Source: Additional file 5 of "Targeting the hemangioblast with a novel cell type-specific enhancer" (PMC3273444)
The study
The authors electroporate reporter constructs carrying pieces of the regulatory region of the chick Cerberus gene into early chick embryos, grow the embryos in culture, and test whether one fragment (PCR8, called Hb) can serve as a live reporter for hemangioblasts, the proposed common precursors of blood and endothelial cells.

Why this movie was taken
It tries the reporter in live imaging at an older stage than the other movies. One embryo was co-electroporated at stage HH4- with Hb-eGFP (green, cells in which the Hb fragment drives, or has driven, eGFP) and pCAGGS-RFP (red, a ubiquitous reporter used as the electroporation control). Cells carrying both can look yellow. The yolk sac was imaged at HH12 on a confocal microscope with a 10x objective. Single panel, green and red overlaid; 3 min per frame, 75 min in total, clock in minutes at upper left. No scale bar is given.

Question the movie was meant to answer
How are the green cells arranged in the yolk sac, and do their positions or arrangement change over 75 min?

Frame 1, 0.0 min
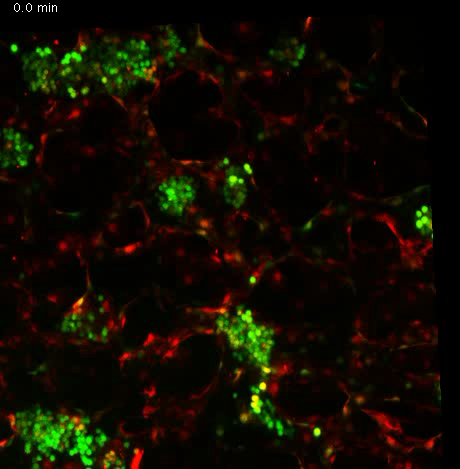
The yolk sac of this HH12 chick embryo is making its first blood and its first vessels together. In the extraembryonic mesoderm, clusters called blood islands produce round primitive blood cells, while flattened endothelial cells enclose them and join into a capillary plexus, which the newly beating heart begins to perfuse at around this stage. Both lineages are proposed to share a precursor, the hemangioblast. Because eGFP is stable, Hb-eGFP marks cells in which the fragment is active or was active earlier, so it cannot by itself show that a cell is still a precursor.

Hb-eGFP cells are already sorted into compact clusters of dozens of small, round cells, the arrangement expected of blood islands, with a few round cells lying alone. One cluster tapers into a narrow file of cells, perhaps filling a vessel segment. Fainter Hb-eGFP also appears in thin, elongated cells along strands between clusters, which are probably endothelial. Cells expressing the RFP control are more widespread, many stretched around rounded gaps that may be the avascular meshes of the plexus. Few cells are strongly positive for both, partly because electroporation is mosaic. The movie will test whether clustered cells stay put, rearrange or leave into flow.

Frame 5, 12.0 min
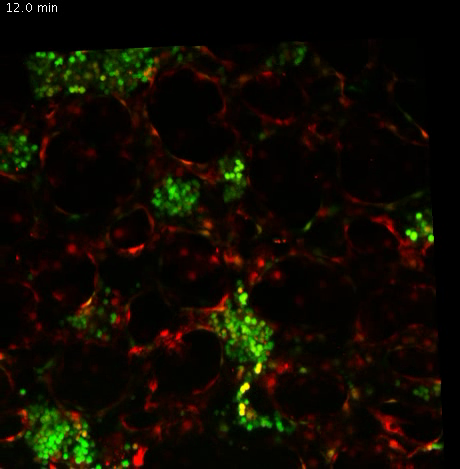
The blood islands hold their positions over these 12 minutes, but the round cells within and beside them rearrange, so the clusters look cohesive without being rigid. The Hb-eGFP cells of the central island push out a short stack along the neighbouring strand. Its tail of cells, several also RFP-positive, changes gradually from a compact bend into a longer, thinner file curving around an open mesh. That shape supports the earlier guess that these cells occupy a vessel segment, though the frames cannot tell active crawling from passive displacement by fluid or tissue strain.

Two isolated round cells, bright for Hb-eGFP and also RFP-positive, stay nearly still for 9 minutes and are both gone from their places by 12. The one above the island may have joined the new stack; either could also have been swept away or left the focal plane. Something already moves faster: beaded RFP trails, each seen in one frame only, appear beside a small island at the edge of the imaged area at 9 minutes and in a strand at 12, probably small particles caught at successive points of the scan as fluid carries them. RFP-positive cells, probably endothelial, keep the same network.

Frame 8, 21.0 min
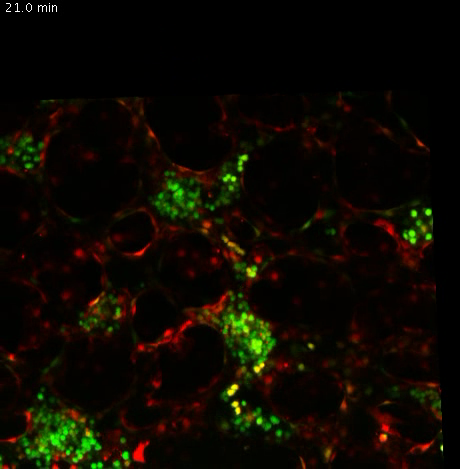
Groups of Hb-eGFP cells are beginning to loosen and send cells along the strands between them, while the surrounding RFP-positive network, probably endothelial, keeps its layout. The stack on the central island advances along its strand and, by 21 minutes, separates as a small clump. The island is therefore less cohesive than the last note suggested. The tail also opens: some double-positive cells stay beside the island, others shift away, and the Hb-eGFP cells beyond them spread out.

Farther up, the smaller of two neighbouring groups stretches into an oblique file, and a few round cells now nearly bridge to its partner. Because the cells move relative to nearby network landmarks, tissue drift alone cannot explain this; intermittent fluid movement or weakening adhesion probably contributes. Fluid movement gains support at a distant junction, where a short Hb-eGFP streak at 15 minutes is followed by a round Hb-eGFP pair resting there at 21. A beaded double-positive streak also appears between islands in the last 3 minutes, probably one or two cells moving during the scan, though focus could contribute. The uppermost large island leaves the imaged area, so its loss is not dispersal.

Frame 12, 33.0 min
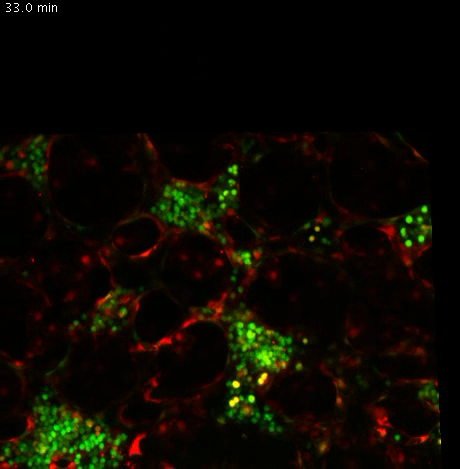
The Hb-eGFP cells exchange between islands and strands rather than simply dispersing. Next to the central island, the small clump creeps further along its strand, and by 27 minutes single round cells trail behind it in a loose file, probably one vessel wide. On the opposite side the gap to the tail closes, so the opening described last time was not one-way. Double-positive pairs turn and shift but mostly stay together, suggesting adhesion or recent sister cells. The two upper groups also meet more fully.

Some movement is much faster and comes in jumps. At 24 minutes the double-positive streak is replaced by two round double-positive cells at its upper end, against the next island. One is still there at 27 minutes while a shorter streak lies on the strand; at 30 minutes both places are empty and two double-positive cells sit at the distant junction beside the earlier Hb-eGFP pair, where they remain. Their similar balance of eGFP and RFP suggests the same two cells. If so, one crossed more than ten cell widths in 3 minutes, too fast for crawling and probably carried by fluid, as in the start-and-stop travel of cells in quail embryos at the onset of flow [PMC3667859]. The RFP-positive walls keep their connections while the upper meshes shift and deform.

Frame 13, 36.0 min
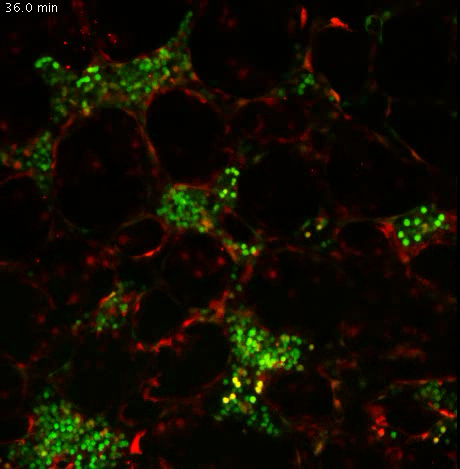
The large uppermost blood island has kept its place in the network while out of view. Re-centring of the field, not cell arrival, restores it here, which confirms that its earlier loss was not dispersal. It is still packed with round Hb-eGFP cells, tapers into a strand at one corner and is bordered by RFP-positive, probably endothelial, walls. Several of its brightest cells form short bars and an arc; these may be rows of touching cells or cells moving during the scan, so one frame cannot establish flow.

Elsewhere, local rearrangement continues. The central island's shoulder spreads along its strand toward a lone round cell, while one double-positive pair in the tail turns and another separates slightly, so any adhesion between them is loose. The two cells at the distant junction change their spacing but remain there, favouring lodging over brief passage. Neighbouring walls keep their connections, consistent with cells shifting inside a stable plexus.

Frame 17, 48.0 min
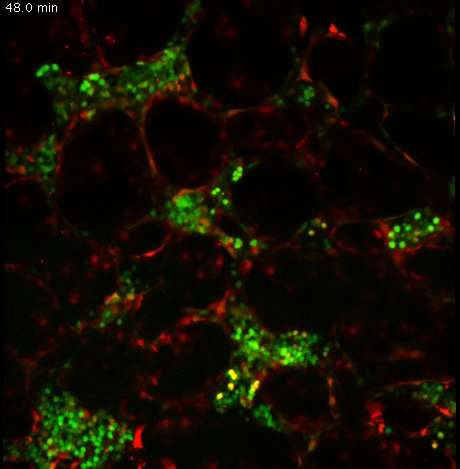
Hb-eGFP cells keep moving in small groups through a plexus that holds its layout. In the central island with the double-positive tail, the shoulder pushes along its strand after a lone leading cell. By 48 minutes a waist separates it from the rest, as though it were moving off as a loose cohort. The tail also divides: one double-positive pair comes apart, and the cells beyond bunch into a separate clump. At the next island up, the stack stretches and splits, its gap widening from 39 to 45 minutes. The outer cells continue outward while the others settle back toward the island, so cells in one strand move in opposite directions, which argues against steady one-way flow there. Local adhesion, active motility or weak oscillating fluid could explain this.

A small island across one mesh from the central island meanwhile passes cells through a narrow neck between RFP-positive walls into the next strand segment, where Hb-eGFP signal rises by nearly half and a new group forms. The bright bars in the uppermost island persist while gradually changing shape, favouring touching cells over scan streaks. The far cluster shifts with its RFP-positive wall, probably through tissue strain rather than migration, and the two lodged cells remain.

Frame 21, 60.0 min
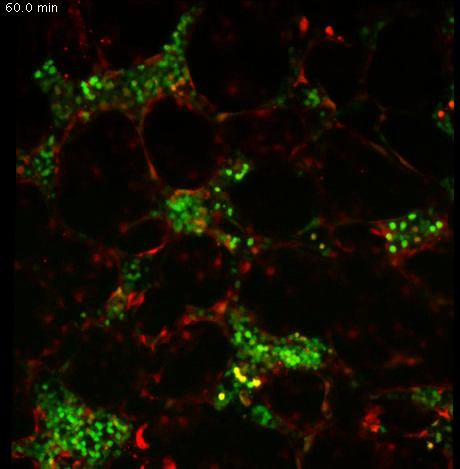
The round Hb-eGFP cells are still regrouping locally inside a stable plexus, but the uppermost island now begins to send cells outward. From 51 minutes bright round cells enter its corner strand and climb it in a file, keeping one direction relative to the walls, so this is movement rather than a change of focus. Its bright bars loosen into individual round cells, confirming that they were touching cells.

In the central island the shoulder keeps advancing toward its leading cell, but the waist behind it fills in, so the last note's idea of a departing cohort now looks wrong: the island is lengthening along its strand while staying joined. In its tail, the separated double-positive cells gather step by step into a short chain, with one cell left apart. At the next island up, one cell that had stayed behind moves out to join the outer group while another slides away into a side strand. Such reversible contacts suggest weak adhesion in a confined space.

At the distant junction the lodged pair turns through a large angle without leaving, consistent with small fluid movements or active motility rather than sustained flow. The RFP-positive walls keep their connections.

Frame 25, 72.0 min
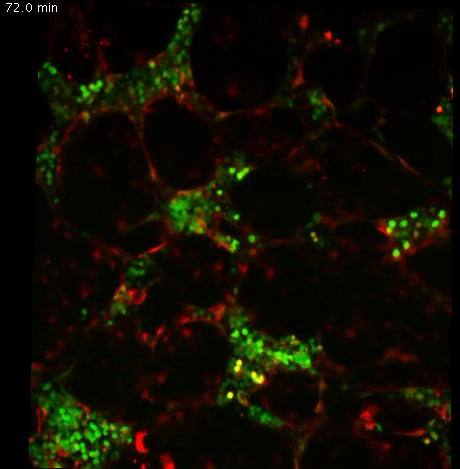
The round Hb-eGFP cells keep exchanging neighbours around the central island, while the uppermost island exports cells along its corner strand. Between 60 and 69 minutes the leading bright cell of its file advances about one to two cell widths every 3 minutes and reaches the edge of the imaged area, with others following in the same direction. This looks like slow, one-way drift through a vessel, probably driven by fluid or by crowding from behind.

In the central island's tail, the double-positive chain seen at 60 minutes breaks within 3 minutes: one cell leaves the upper group, pauses between groups, and by 69 minutes joins the lower pair as a bent trio. This partner exchange supports weak, reversible adhesion and makes lasting sister-cell pairing unlikely for at least some cells.

The island's shoulder has stopped gaining ground on the adjacent wall. It opens into looser rows with gaps, so the lengthening described last time was not sustained. Just beyond the tail, a compact clump spreads into a band along its strand, probably fitting the vessel's shape. At the distant junction, the two lodged cells come together within 3 minutes and stay close. The RFP-positive walls keep their connections. Confined motility or small fluid movements could explain the shuffling in these central segments, where sustained flow is less likely.

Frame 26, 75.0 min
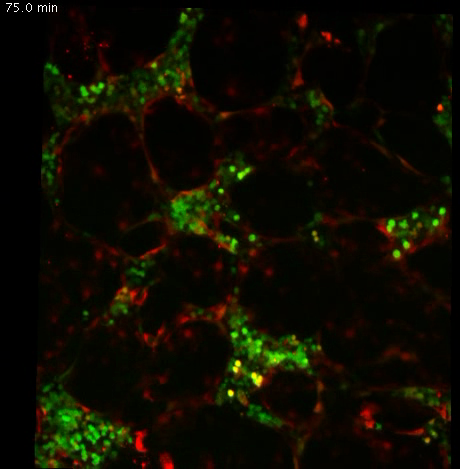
Around the central island the movie ends with only small local adjustments, while the file leaving the uppermost island shifts a little further outward. In the central island's tail, the bent double-positive trio stays together and folds slightly tighter, while the nearby pair and lone cell barely move. The new contact has lasted through the last frames, though earlier exchanges suggest it may be temporary. The shoulder shifts only subtly, and the lodged pair at the distant junction remains.

Over 75 minutes, round Hb-eGFP cells, probably primitive blood cells, exchange neighbours and shift along strands within a persistent, probably endothelial network. Most stay in or near their islands, but the uppermost island sends a file outward, a small island passes many of its cells into the next strand, and a double-positive pair probably jumps to a distant junction. This fits blood cells loosely held in vessels with slow or intermittent flow that differs between segments; imaging every 3 minutes could miss fast-moving cells, and culture may weaken circulation. No cell is seen changing from round to endothelial. Because eGFP persists, the pattern fits blood and endothelial descendants of Hb-active cells but cannot identify current hemangioblasts.

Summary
The HH12 yolk sac makes blood and vessels side by side: blood islands of round cells, probably primitive blood cells, sit within a plexus of stretched, probably endothelial cells. At 0 min, Hb-eGFP cells already form compact islands, with fainter thin Hb-eGFP cells along some strands; RFP outlines much of the network. By 21 min the central island's tail opens, and round cells nearly bridge two neighbouring islands. A double-positive streak at 21 min is followed by a resting pair at 24 min, and by 30 min two double-positive cells, probably the same pair, sit at a distant junction, where they remain. Between 36 and 60 min the central island lengthens along one strand, then loosens into rows by 72 min, while its double-positive cells join, part and regroup. From 36 to 48 min a small island passes cells through a neck into the next strand. From 51 min the uppermost island sends a file out along its corner strand to the edge of the imaged area. Meshes shift and deform, but the walls keep their connections. The movements probably combine confined motility with slow or intermittent flow that differs between segments.

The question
The movie answers the question partly. Arrangement is clear: most bright Hb-eGFP cells are round and grouped in islands, with short files, lone cells and fainter elongated cells along strands (0, 36 and 75 min). Arrangement also changes: the central island goes from a compact mass with a narrow tail (0 min) to an elongated, branched group (60 and 75 min), neighbouring islands become bridged (21 and 36 min) before the bridging stack splits (39 to 45 min), and cells leave two islands along strands (36 to 75 min). The islands' places in the network persist; re-centring at 36 min shows that the uppermost island never dispersed. Focus shifts, tissue strain and 3 min intervals obscure how individual cells move. Stable eGFP cannot identify current hemangioblasts.

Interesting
First, double-positive cells join and part within minutes (48 to 72 min), suggesting weak, reversible adhesion. I am fairly confident of the exchanges, less so of the cause. Faster volumetric imaging with nuclear tracking, then perturbing candidate adhesion molecules, would test this.

Second, transport differs between neighbouring segments. A double-positive pair probably jumps more than ten cell widths within 3 to 6 min (24 to 30 min), the uppermost island's file drifts one way at about a cell width or more every 3 min (60 to 69 min), and cells in another strand move apart in opposite directions (36 to 48 min). Quail embryos show similar start-and-stop travel when flow begins [PMC3667859]. The study's younger yolk sac movie (HH10 to HH11) shows islands changing much less between frames at the same interval, so flow onset may loosen them, though magnification and rendering differ. Confidence is moderate. Injected tracer beads would reveal fluid movement, and stopping the heart or inhibiting actomyosin would separate the causes.

Third, islands seem to mould to the spaces between walls: the central island spreads around a mesh, and a clump beyond its tail becomes a band (60 to 75 min). Blood cells may be filling lumens that are opening. Confidence is low, because focus varies. Labelling endothelial membranes and the lumen in three dimensions would show whether lumens open before cells enter.

